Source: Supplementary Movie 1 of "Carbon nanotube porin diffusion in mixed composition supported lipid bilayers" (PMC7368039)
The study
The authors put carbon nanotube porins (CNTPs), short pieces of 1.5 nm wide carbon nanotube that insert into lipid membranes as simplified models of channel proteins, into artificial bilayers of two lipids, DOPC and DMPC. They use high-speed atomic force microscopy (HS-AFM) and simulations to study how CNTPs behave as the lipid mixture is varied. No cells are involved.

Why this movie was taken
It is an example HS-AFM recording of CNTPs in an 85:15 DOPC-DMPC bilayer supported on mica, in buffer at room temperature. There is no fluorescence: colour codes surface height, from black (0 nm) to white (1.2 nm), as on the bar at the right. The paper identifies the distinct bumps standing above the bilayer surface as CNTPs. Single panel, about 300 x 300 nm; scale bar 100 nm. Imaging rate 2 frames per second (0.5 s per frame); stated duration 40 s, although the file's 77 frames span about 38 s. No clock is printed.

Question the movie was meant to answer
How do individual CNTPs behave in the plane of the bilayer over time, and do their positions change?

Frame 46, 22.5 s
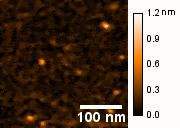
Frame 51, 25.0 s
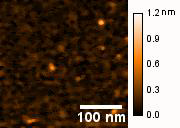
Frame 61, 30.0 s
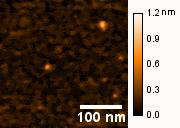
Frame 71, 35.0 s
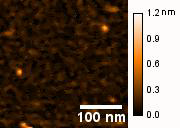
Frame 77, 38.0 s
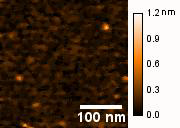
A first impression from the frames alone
The 60 nm jump is probably one porin's real move, almost exactly along the scan-line axis. Frames: between 32.5 and 33.5 s the tall bump and its faint companion both shift about 55-63 nm in the same direction, and their offset is roughly the same before (32.5 s) and after (34.5 s). The tall bump changes its position across the scan lines by only a few nanometres at most. The upper and lower-right bumps do not follow, so this is not field drift. The notes report that at 33.0 s the companion was already displaced while the tall bump was shrunken on its old spot. Inference: if the companion is a tip ghost, this is one porin caught leaving mid-frame, with the ghost lines scanned later. That favours one porin over replacement by another, and with uniform line timing puts the move at roughly 0.1 s or less. A step far larger than its usual ones and aligned with the fast-scan axis suggests dragging by the tip, possibly after release from the mica; a rare free excursion is the alternative.

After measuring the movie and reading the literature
Double-tip ghost catches one porin's 61 nm leap
In one event, a faint copy made by a second point on the microscope tip suggests that a single nanotube pore jumped about 61 nm sideways within roughly a tenth of a second; whether the tip pushed it was not tested.

The cause of this jump could not be tested: there is no retrace, error signal, recorded slow-scan direction or force series. What follows concerns one event.

The jump itself is real. Between frames 66 and 68 the left-hand bump shifts 61 nm, 0.4 degrees from the scan-line axis, while the upper-right bump stays put. Its earlier linked steps had an rms of 7.5 nm and a maximum of 22 nm, though the linking gate excluded anything beyond 14 pixels.

The companion is a tip ghost. Averaging the surroundings of three of three bump groups reveals the same faint copy, about 26 nm right and 43 nm up. It is missing from three of three other movies. A second contact point on this movie's tip is the simplest cause.

Frame 67 is then informative. On the old spot only a three-line slice of the bump remains, at normal peak height, while a ghost appears that belongs to the new spot and predicts the next frame's position to about 2 pixels. No ghost of the old spot is seen, but that is weak evidence: this bump's ghost is undetected in 5 of 19 frames, including the four from 62 to 65. One moving porin is therefore favoured over replacement, at about 0.8, but identity is not proved.

Bump and ghost lie about 20 lines apart, so the change took about 80 ms or less whichever way the scan ran, if lines are evenly timed. That needs a diffusion coefficient near 0.013 square micrometres per second, hundreds of times this bump's usual value.

Line order is less secure. Ghosts led the bump in 5 of 22 steps and lagged in 0 of 21, but two of the five were added by hand. A trimmed regression supports bottom to top overall, not in y alone; an earlier, looser one pointed the other way in y.

Dragging by the tip is possible, not shown. The bump was cut under the tip, and large steps in this movie lean towards the fast axis. Against this, movie 2 leans the other way, streaking can bias the measure, and none of 15 bumps before other large linked steps was similarly cut. Spontaneous release from mica is equally likely.

The source text and Figures 2 and 3 describe diffusion and possible mica contact, and I found no jump, ghost or tip effect there; other figures were read by caption only. Tip disturbance and streaking are known. Practically, some faint bumps in Movie 1 are copies and should not be tracked as porins.

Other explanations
1. Replacement by another porin (about 0.15). Needs one to vanish and another to appear within about 20 lines. Against: cut bump at old site, ghost at new site, only a weak patch there in the bump lines. For: the missing old-site ghost is weak evidence, since this ghost fails in 5 of 19 frames; identity is unprovable.
2. Companion is an independent porin (below 0.03). Against: same offset in 3 of 3 bump groups, 0 of 3 other movies.
3. Top-to-bottom scanning (about 0.25). The ghost would come first, so the porin would have gone out, back and out again within a second. For: y axis of a check. Against: checks (combined) and 31; frames 33 and 67 would both need the reversal.
4. Drift, splice or compression fault (below 0.02): reference bump still, no duplicated frames.
5. Spontaneous release from mica or free excursion (about 0.45 as cause). For: the needed D is reasonable for an unpinned membrane inclusion; large steps in movie 2 are not fast-axis biased. Against: coincidence with the tip crossing, roughly 4-5% from about 5 of 128 lines (inference, one event).
6. Tip push, drag or release (about 0.45 as cause). For: bump cut under the tip; large steps in movie 1 lean to the fast axis (cos2theta 0.32, n = 23, p 0.014 at 5 px or more; 0.39, n = 15, p 0.016 at 6 px or more). Against: p values unadjusted and steps pooled across bumps; streaking can bias x; movie 2 leans opposite (-0.21, n = 37); bumps before other linked steps of 6 px or more are nearly whole (median 6 rows against 7, 0 of 15 with 3 rows or fewer).

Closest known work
Nearest opened: PMC7496922 (passages): the HS-AFM tip disrupts streptavidin-biotin binding, lateral forces are suggested, and tip effects are said possibly to alter diffusion kinetics. Same: disturbance by the scanning probe. Differs: dissociation on DNA origami, not a jump within a membrane.
PMC6255864 (opened, passages): fast annexin trimers appear only as streaks along the fast-scan direction at 1-10 frames/s. Same: motion within a frame distorts the image. Differs: no ghost used as a second time point.
PMC7368039 (source, opened): same movie, reports diffusion only.
PMC9813222 and PMC4021860 (not opened, search abstracts only): tip-shape reconstruction; tracking software for mica-supported bilayers.
What is left as new is small: one event in which a double-tip ghost bounds the timing of a porin's hop. Six searches found no such use in their openly licensed results.

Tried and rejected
- First ghost-offset regression, loose localisation (sd about 2.5 px): y favoured top-to-bottom (0.046), x weakly bottom-to-top (0.79). This goes against my line order; the trimmed fit is tighter but was done afterwards.
- Feedback bands in frames 39 and 44 as scan-direction clues: not decisive.
- Frames 17-18 as a third jump: streaked ghost at the left edge implies a position outside the field, so unverifiable.
- Faint row-68 to 71 smear in frame 67 as a drag trail: frame 68 has a similar smear.
- Truncation as a general sign of large steps: 0 of 15 bumps before linked steps of 6 px or more were cut to 3 rows or fewer.

